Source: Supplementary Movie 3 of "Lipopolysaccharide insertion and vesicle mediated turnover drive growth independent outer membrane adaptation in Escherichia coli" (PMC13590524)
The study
The authors label LPS, the main glycolipid of the outer leaflet of the outer membrane, through a modified sugar (Kdo-azide) that the cells build into it, and use super-resolution microscopy to follow where LPS is inserted and what happens to it afterwards.

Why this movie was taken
It is one of three movies of optical sections (lower outer membrane, mid-cell, upper outer membrane) used to follow LPS already present at labelling. This one should be the upper outer membrane; that match rests on the file caption and order, as the frames carry no section label. Live E. coli BW25113 cells, pre-labelled with Kdo-azide and then AF488 dye by copper-free click chemistry, are on M9 medium/agarose pads at 37 °C. Green is this older (background) LPS; LPS made later is not labelled. Single panel, 3D-SIM², clock printed from 0 to 30 min; about 16 distinct time points. The white bar is a scale bar, length not stated for the movie.

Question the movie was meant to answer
How is the labelled older LPS distributed over the cells, and does that distribution change over time?

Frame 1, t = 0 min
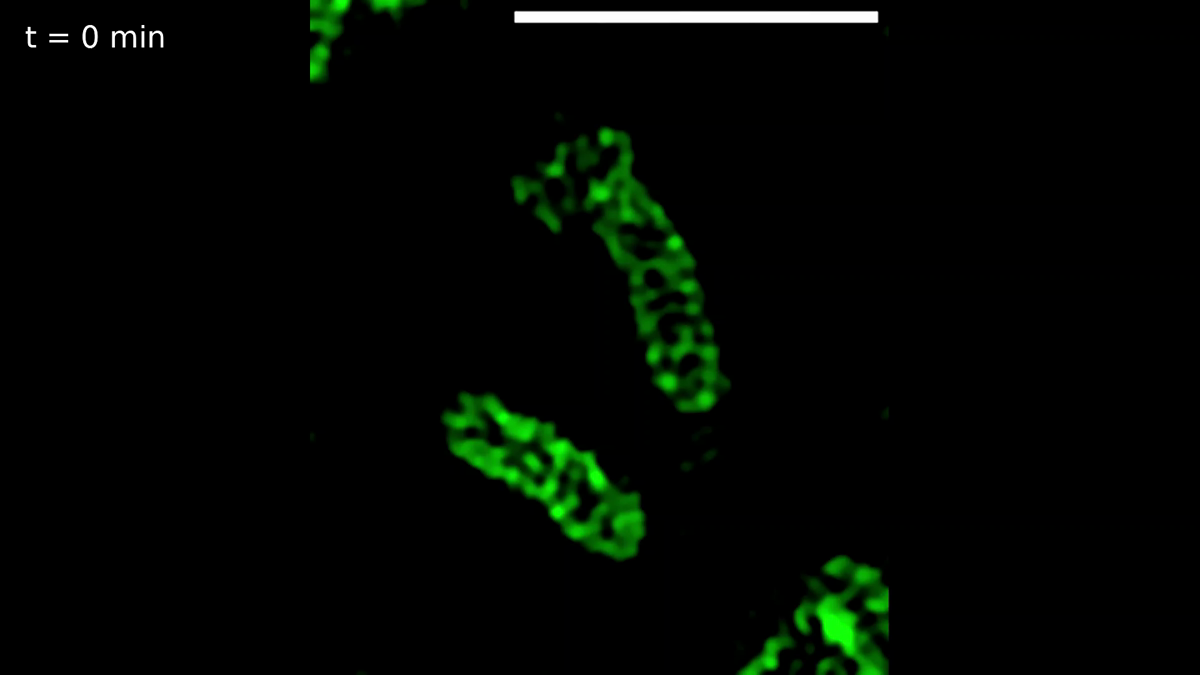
These E. coli cells carry an asymmetric outer membrane, with phospholipid in the inner leaflet and mostly LPS, packed around β-barrel proteins, in the outer. In other work, LPS is made at the inner membrane, carried across the periplasm by the Lpt protein bridge and inserted from below by LptDE. Once there, it is held by divalent cations between neighbouring molecules and by contacts with outer membrane proteins, so it hardly diffuses: bleached spots of the same kind of label did not recover in two minutes (PMC11912417). Here the cells built Kdo-azide into the LPS core, and the clicked AF488 marks only molecules exposed at the surface when the dye was added. LPS inserted afterwards is dark, so growth should dilute the old material, and where it thins will show where new envelope goes in and whether old LPS mixes with it.

At the start, old LPS covers each rod from end to end, poles included, with no large unlabelled zone at mid-cell or either pole. It forms an uneven mesh of bright patches around small dark gaps, which could be LPS-poor, protein-rich areas or incomplete labelling, although SIM reconstruction can exaggerate such texture. The cells differ in brightness, probably through uneven Kdo-azide uptake or focal height. The two whole rods are nearly equal in length; the slightly longer, curved one meets a shorter labelled cell at an angle, possibly a sister. The mid-cell section of this field gives that neighbour an outline of its own.

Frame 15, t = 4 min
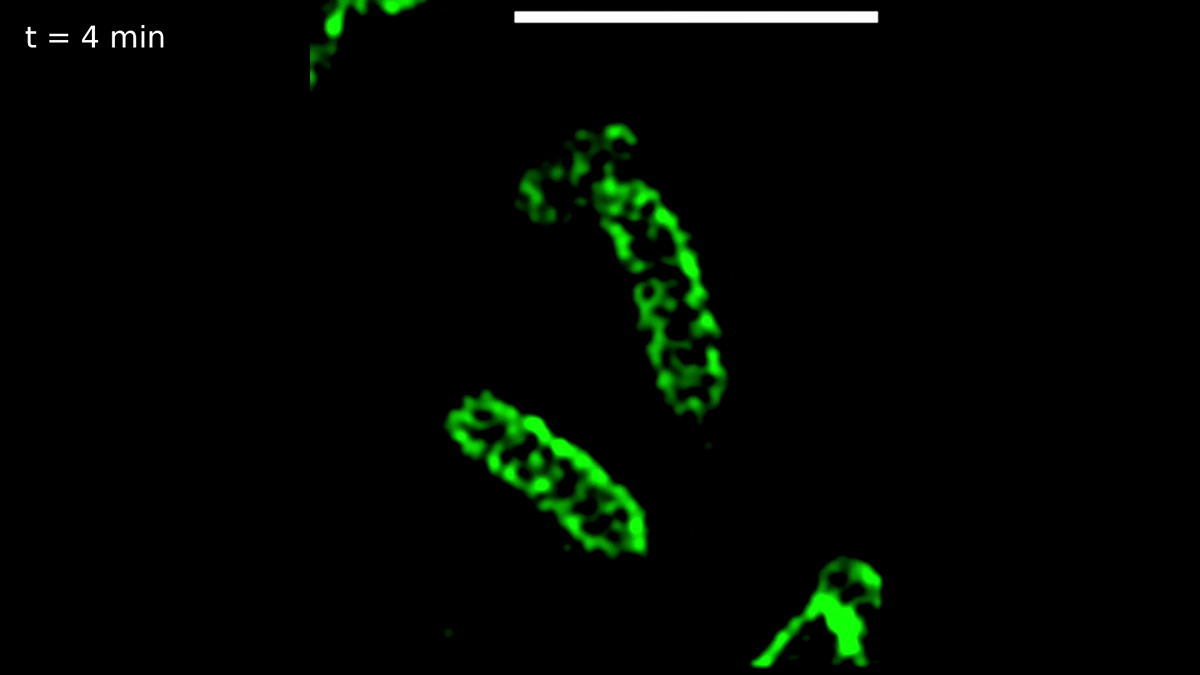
Four minutes is too short for these cells to dilute old LPS much: in minimal medium at 37 °C, *E. coli* typically takes about an hour or more to double. Accordingly, the two main rods show no clear lengthening, and old LPS still reaches both poles with no label-free band at mid-cell.

The pattern has changed, though. Old LPS now forms brighter, more continuous lines along the sides of the rods, with larger gaps over the middle. No labelled LPS is being added, so the brightening is not new LPS; the section has probably moved deeper, catching the side walls edge-on. The cell near the lower edge, now reduced to bright outlines, fits this. The mesh cannot therefore be matched patch for patch, and its change is not evidence that LPS moved sideways.

The longer rod now shows a more distinct rounded end beside the fainter angled segment, which strengthens the reading of two separate cells.

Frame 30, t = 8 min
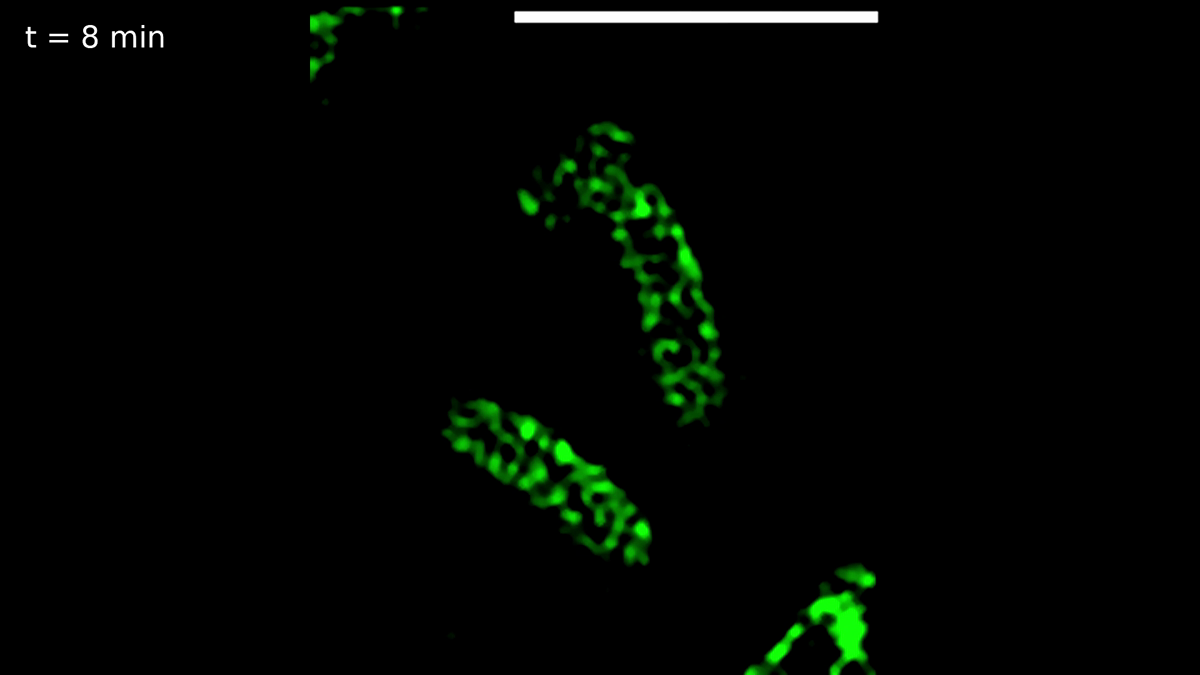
Old LPS is staying roughly where it was, rather than mixing along the cell. The brightest patches on one side of the shorter rod persist from 4 to 8 min at nearly the same spacing, and the longer rod keeps a bright stretch on its outer curve. A freely diffusing membrane lipid would erase patches this small within seconds, so their survival fits LPS held by its neighbours, divalent cations and proteins. My earlier caution was too broad: over this interval the coarsest patches can be matched, although the fine mesh, including a small ring in the longer rod, still cannot.

The side lines have become dimmer and more beaded, while the label over the middle has gained relative to them. Growth over four minutes should dilute old LPS by only about 5%, so a shallower section is the likelier cause. The shorter rod is only about 3% longer, and old LPS still reaches both poles with no label-free band, so no localised insertion zone is evident yet.

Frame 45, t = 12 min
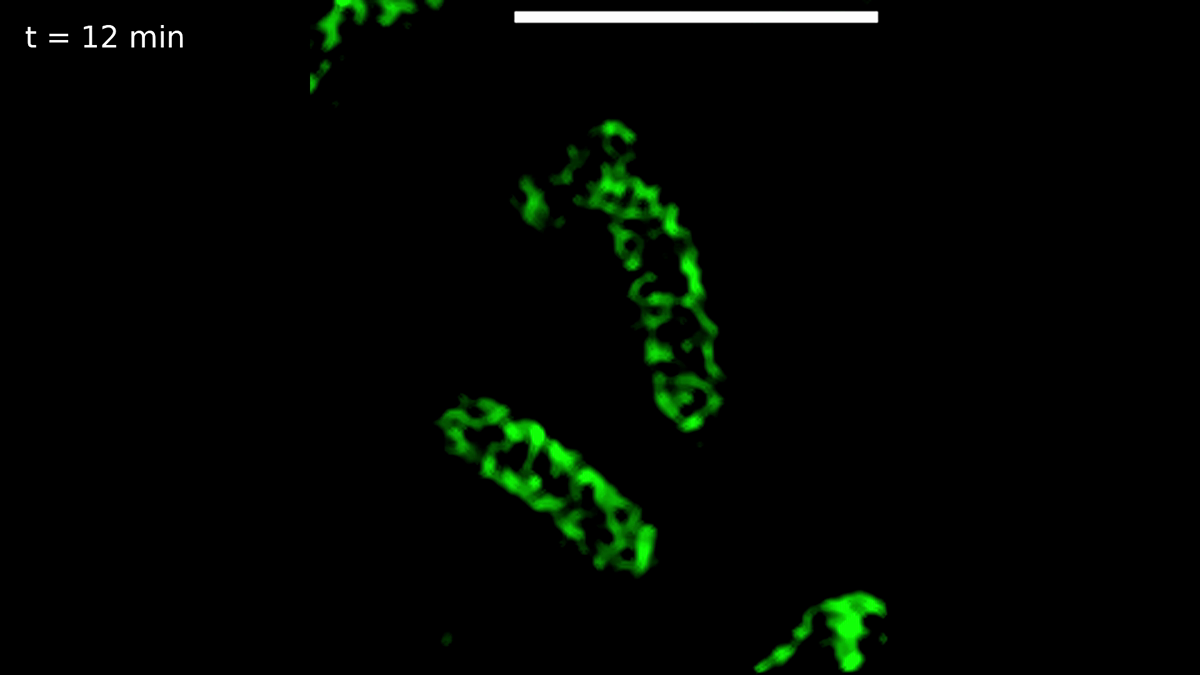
The poles of these cells seem to be holding their old LPS. A bright patch at one tip of the shorter rod persists and now spans much of that cap, and the facing pole of the longer rod stays outlined. In other work, new LPS enters along the cell cylinder and at the division site but not at the old poles (PMC11898776), and outer membrane proteins are likewise added mostly at septa and little at poles (PMC11912417). Retained polar label would fit that, but the evidence here is still thin.

Wider dark gaps interrupt the old LPS over the middle of both rods. Scattered insertion of unlabelled LPS could open such gaps, but similar ones at 4 min had largely filled by 8 min, so a deeper section is likelier. The side lines have also rebrightened, which argues against bleaching as the reason for the dimming at 8 min.

The shorter rod is about 4% longer, as growth predicts. Its bright patches have blended into a streak on the same side, still favouring slow mixing.

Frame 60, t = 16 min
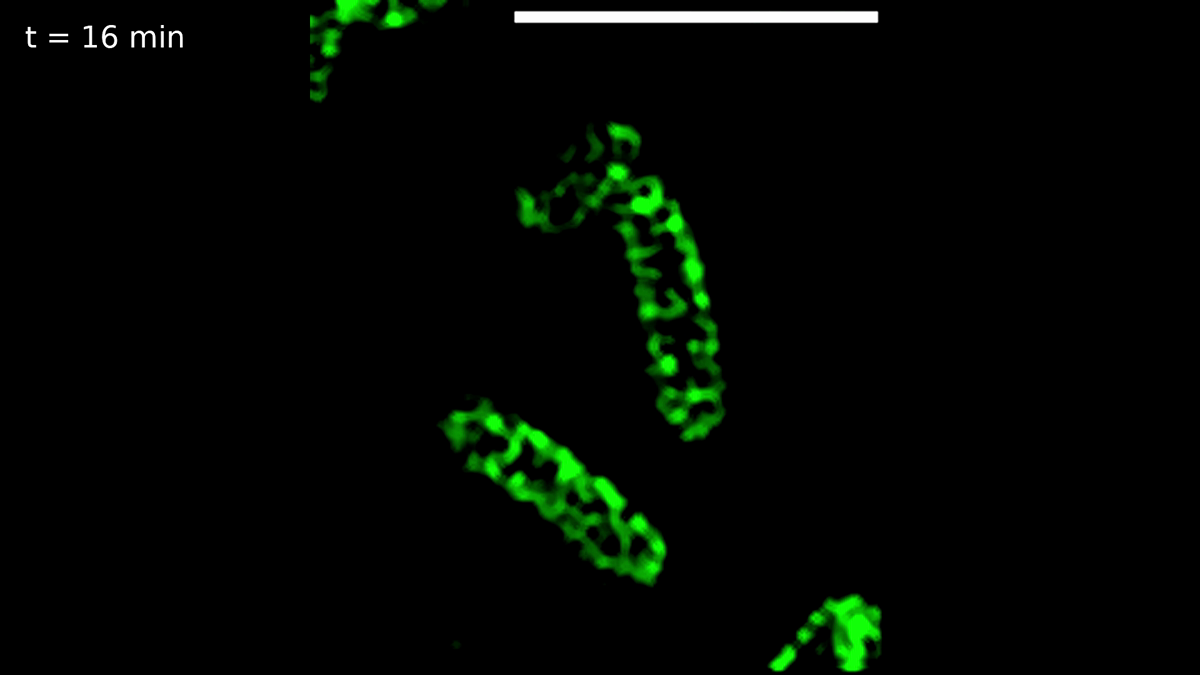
The cells are still holding much of their old LPS in place while they elongate slowly. The longer rod keeps its bright stretch on the outer curve, and the shorter rod keeps the same brighter side. Bound LPS that barely diffuses would do this; free mixing would have evened it out.

The shorter rod is about 3 to 4% longer than at 12 min, close to the growth expected. Old LPS shows no label-free band, which probably means new LPS enters at many scattered sites, although too little has been added to tell. A short break in the longer rod's inner side, near mid-length, is no wider than other gaps in the mesh.

The signal fell and recovered within the interval, so focus rather than bleaching or LPS loss explains it. The bright patch at the shorter rod's tip has spread into a more evenly labelled cap, which is as bright relative to the side wall as at 12 min. That pole is keeping its old LPS, but retention beyond that of the side wall is unproven.

The angled neighbour now shows more of its own outline, fitting a separate cell.

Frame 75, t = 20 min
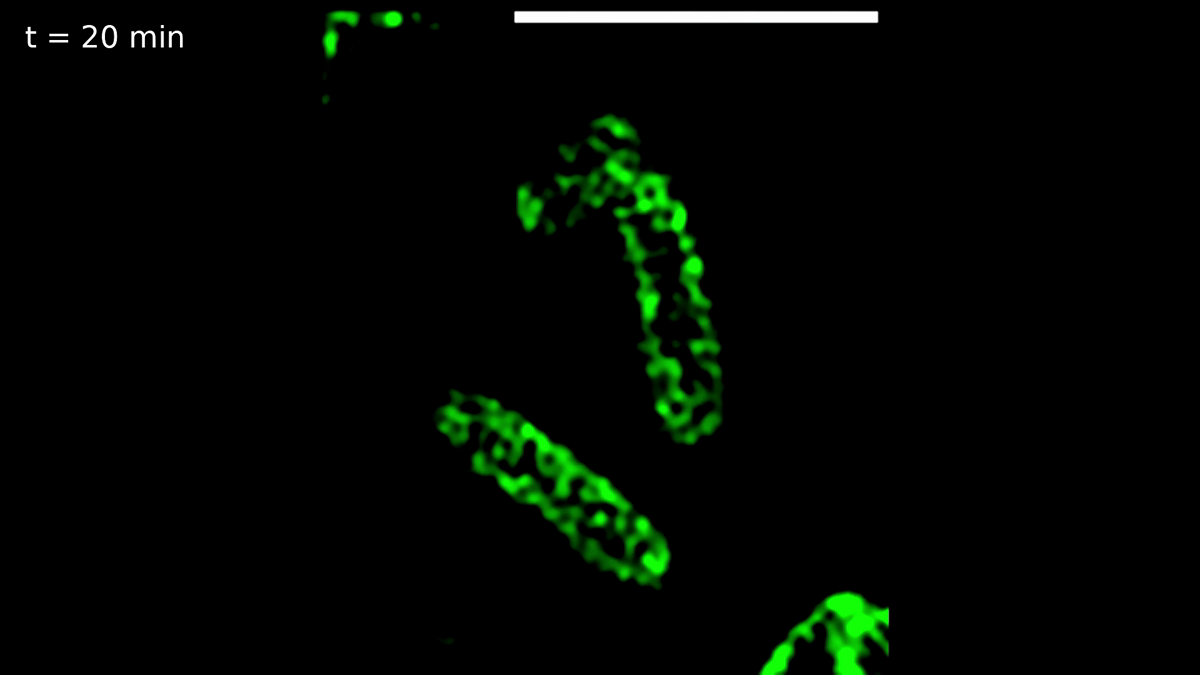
The cells are still holding old LPS in place as they grow. The shorter rod has lengthened steadily, by roughly 5% since 16 min, and the longer rod by about 4%, both close to the growth expected.

Near the longer rod's pole facing the angled neighbour, a small ring of old LPS around a gap survives throughout, and a bright spot on the outer curve stays put. Such fine persistence suggests that neighbours and proteins pin LPS; I was too sweeping at 8 min in treating only the coarsest patches as traceable.

The longer rod's middle now keeps little old LPS between its sides. Insertion of unlabelled LPS there is possible, but much of this clearing came within about two minutes, too fast for growth, and the shorter rod keeps its mesh. A deeper or tilted section of this cell is likelier. The break in its inner side, still open at 18 min, has also refilled by 20 min although no labelled LPS is being added, so it too was probably a change of section or a slight roll of the cell. None of this is yet evidence for a mid-cell insertion zone.

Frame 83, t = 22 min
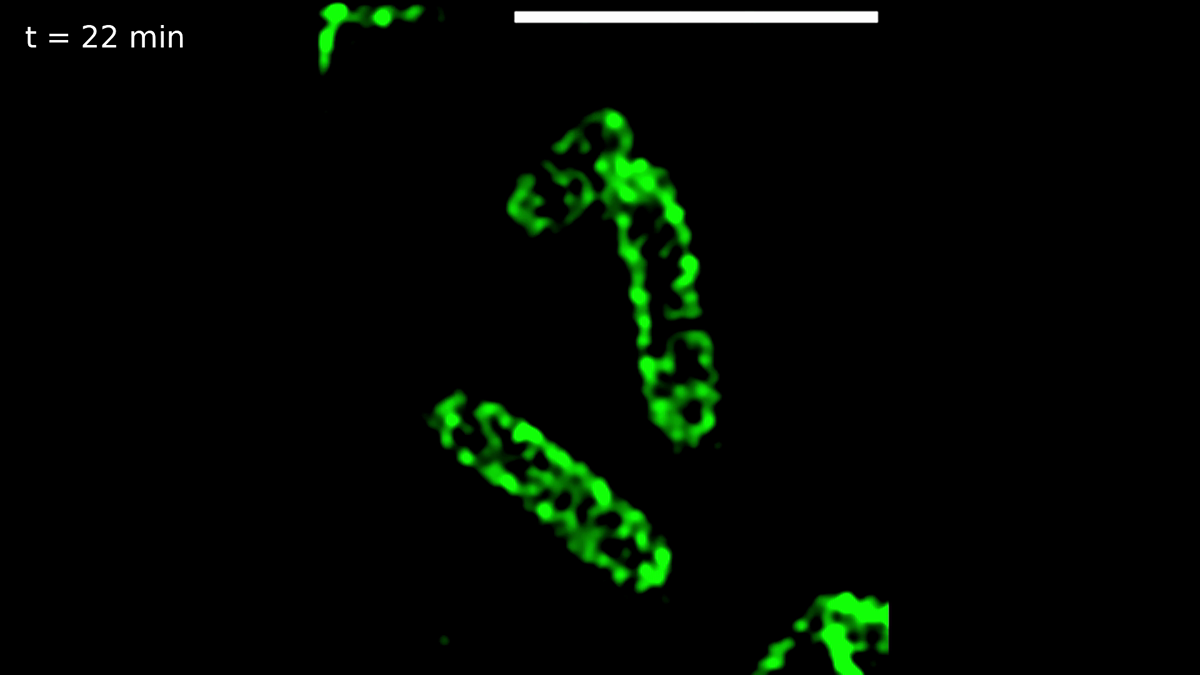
The cells are still pinning the brighter patches of old LPS. The longer rod keeps two bright spots on its outer curve, and the shorter rod keeps its patches on one side at nearly unchanged spacing, as expected for LPS held by its neighbours and by proteins. The finer mesh has rearranged: the small ring near the longer rod's pole has filled in, so I gave its persistence too much weight at 20 min. Several cells show stronger outlines, which points to a focus shift rather than LPS movement.

The longer rod now shows a break in old LPS on its outer side, slightly beyond mid-cell, with labelled edges curving inward. Unlabelled LPS inserted near a future division site could produce this. Label there was already faint at 20 min, and the mid-cell section of the same cell shows the break too, so a shift of this one section cannot be the whole cause. The opposite wall, however, shows no matching break or clear constriction, so the break must persist to count as insertion. The shorter rod's new gap beside one pole also appears in both sections and needs the same test. The shorter rod is about 3% longer than at 20 min.

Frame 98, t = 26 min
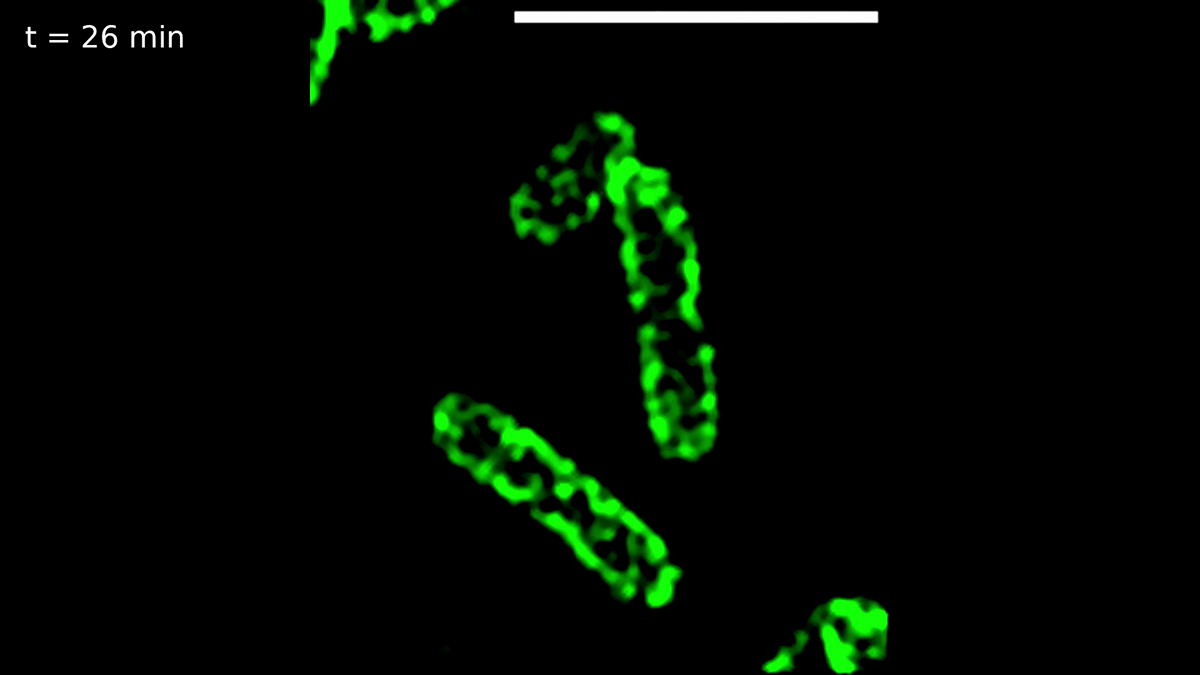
The longer rod may be placing new, unlabelled LPS near mid-cell, where it would later divide. The break in old LPS on its outer side has persisted since 22 min and widened slightly, to about 5% of cell length, and a smaller break now lies nearly opposite. That weakens my 22-min objection that only one wall was affected. The mid-cell section of the same cell shows the outer side thin and the inner side broken at the same level, so focus alone is a poor explanation. Both rods are also roughly 5% longer, so growth could supply that much dark surface if it were concentrated there. In other work, new *E. coli* LPS enters throughout the cell cylinder and at the division site (PMC11898776).

Caution remains, because the longer rod shows no clear constriction in this section and patchy labelling alone leaves gaps elsewhere. The shorter rod's gap beside one pole has narrowed and is faintly bridged here, but the mid-cell section still shows it, so it is probably a real label-poor spot. A new gap near its other pole has no match there and may be focus. The shorter rod also has a slight step and thinning near its middle; one wall is broken there in the mid-cell section, but no label-free band crosses the cell. Bright patches still line both rods' sides, fitting slow mixing.

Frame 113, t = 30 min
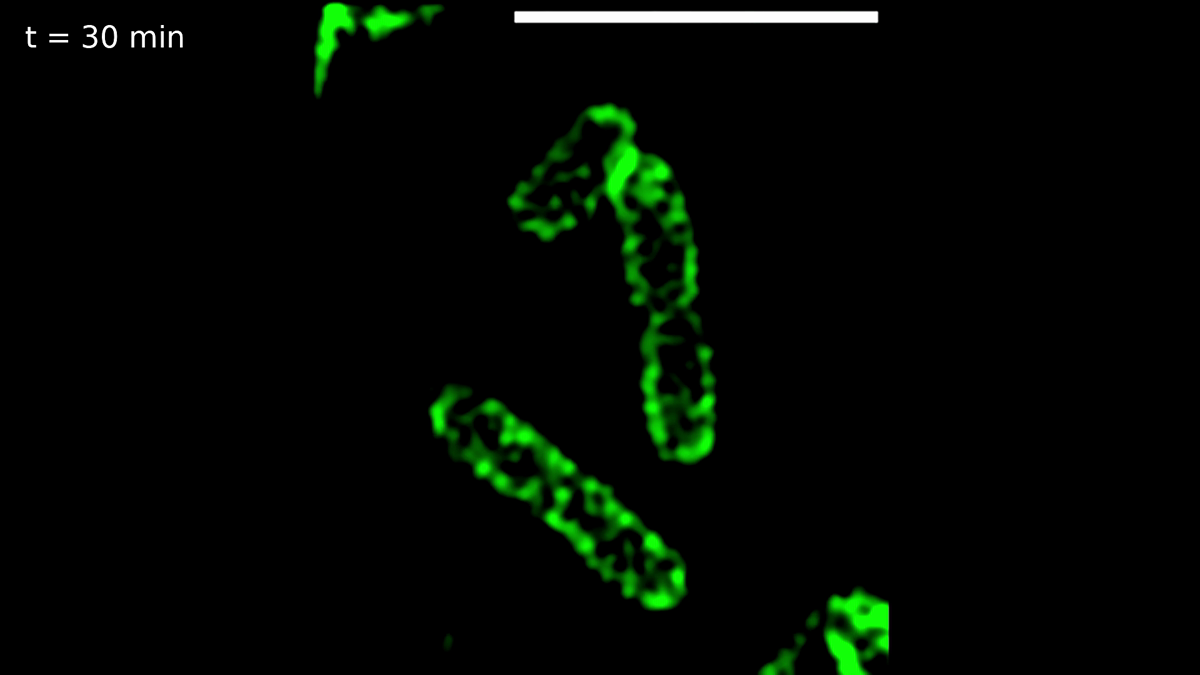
The longer rod is dividing. Near mid-cell its inner side, already bent at 28 min, folds inward, and old LPS forms a waist with thin strands crossing the cell. In the mid-cell section of the same cell, a line of old LPS runs right across at this level at 28 and 30 min, as expected if a septal machinery is drawing the envelope in, though no division protein is labelled. The infolding membrane therefore carries at least some pre-existing LPS.

The outer-side break beside the waist has lasted since 22 min in both sections, now with only faint label entering it, while the inner-side break has refilled here. A lasting label-poor spot at the division site fits local insertion of new LPS, but it is small and one-sided, and uneven initial labelling could contribute. The shorter rod's wall is also interrupted on one side near its middle, and its gap beside one pole is open again; the gap near its other pole has closed, so that one was probably focus.

The shorter rod is about 3% longer; the longer rod changed little and the two are now equal in length. Old LPS still forms patches along the sides. The far caps of both rods stand out more than at 26 min, which could be less diluted polar membrane or an edge-on view. Slow mixing with scattered insertion fits best, with a probable extra contribution at mid-cell.

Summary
*E. coli* builds LPS at the inner membrane and, in other work, passes it across the periplasm through the Lpt bridge to LptDE, which inserts it into the outer leaflet. Neighbouring LPS, divalent cations and outer membrane proteins then hold it nearly still. Only LPS exposed at labelling carries AF488 here, so growth should dilute it.

At 0 min, old LPS covered the rods as an uneven mesh, poles included. Over 30 min the shorter rod lengthened by about a third, a doubling time near 70 min, and the longer rod by about a quarter, leaving them equal. From 2 to 24 min, the shorter rod's bright patches on one side stayed about a third, a half and two-thirds of the way along, spreading apart as it grew, while the finer mesh kept rearranging, partly through focus. From 22 min a break in old LPS persisted on the longer rod's outer side, next to the place where this rod formed a waist at 28–30 min. Old LPS still lined both rods.

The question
The movie answers this largely. Old LPS lies patchily over the whole cell, and that broad distribution persists: at 0, 8, 16 and 30 min it reaches both poles and both sides, without segregating to the poles. Patches that keep their place along a growing rod favour slow mixing, with new LPS inserted between them at many sites, though neither process is seen directly. Small departures remain: lasting label-poor spots near mid-cell, and far poles that become brighter relative to the side wall. Other work reports both widespread insertion with mild polar accumulation of old LPS (PMC11912417) and new LPS along the cylinder and at the division site but not at old poles (PMC11898776). Dilution cannot be measured because brightness varies with focus. The strong side outlines at 22 and 30 min suggest a section nearer mid-cell than the upper surface.

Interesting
1. *Division site.* The longer rod's outer break lasts from 22 to 30 min in this section and in the mid-cell section, beside the waist. In the mid-cell section, old LPS runs right across the cell at 28–30 min. Division is clear; local insertion of new LPS is probable, but similar gaps occur elsewhere, and the septum carries some old LPS too. Label FtsZ or FtsN, add a second-colour pulse for new LPS and image full stacks.

2. *Stable patches and dark gaps.* Bright patches outlast the finer mesh. LPS-rich areas might alternate with outer membrane protein islands, known from other work. I have moderate confidence that the coarse patches are real, because the mid-cell section tracks them at the same places, and low confidence in the fine mesh, which labelling and reconstruction can create. Co-label OmpF or BamA, repeat with another super-resolution method and measure mobility by FRAP.

3. *Labelled poles.* One cap of the shorter rod roughly doubles in brightness relative to the side wall over 30 min, and it rises in all three sections. An inert pole would gain only by about a third to a half as the cylinder dilutes, so tilt or an edge-on view probably adds to it. The other pole gains little, and the bright line at the contact with the angled cell is explained by two adjoining membranes. I have low to moderate confidence in polar retention. Compare with a uniform membrane dye in stacks over several generations.

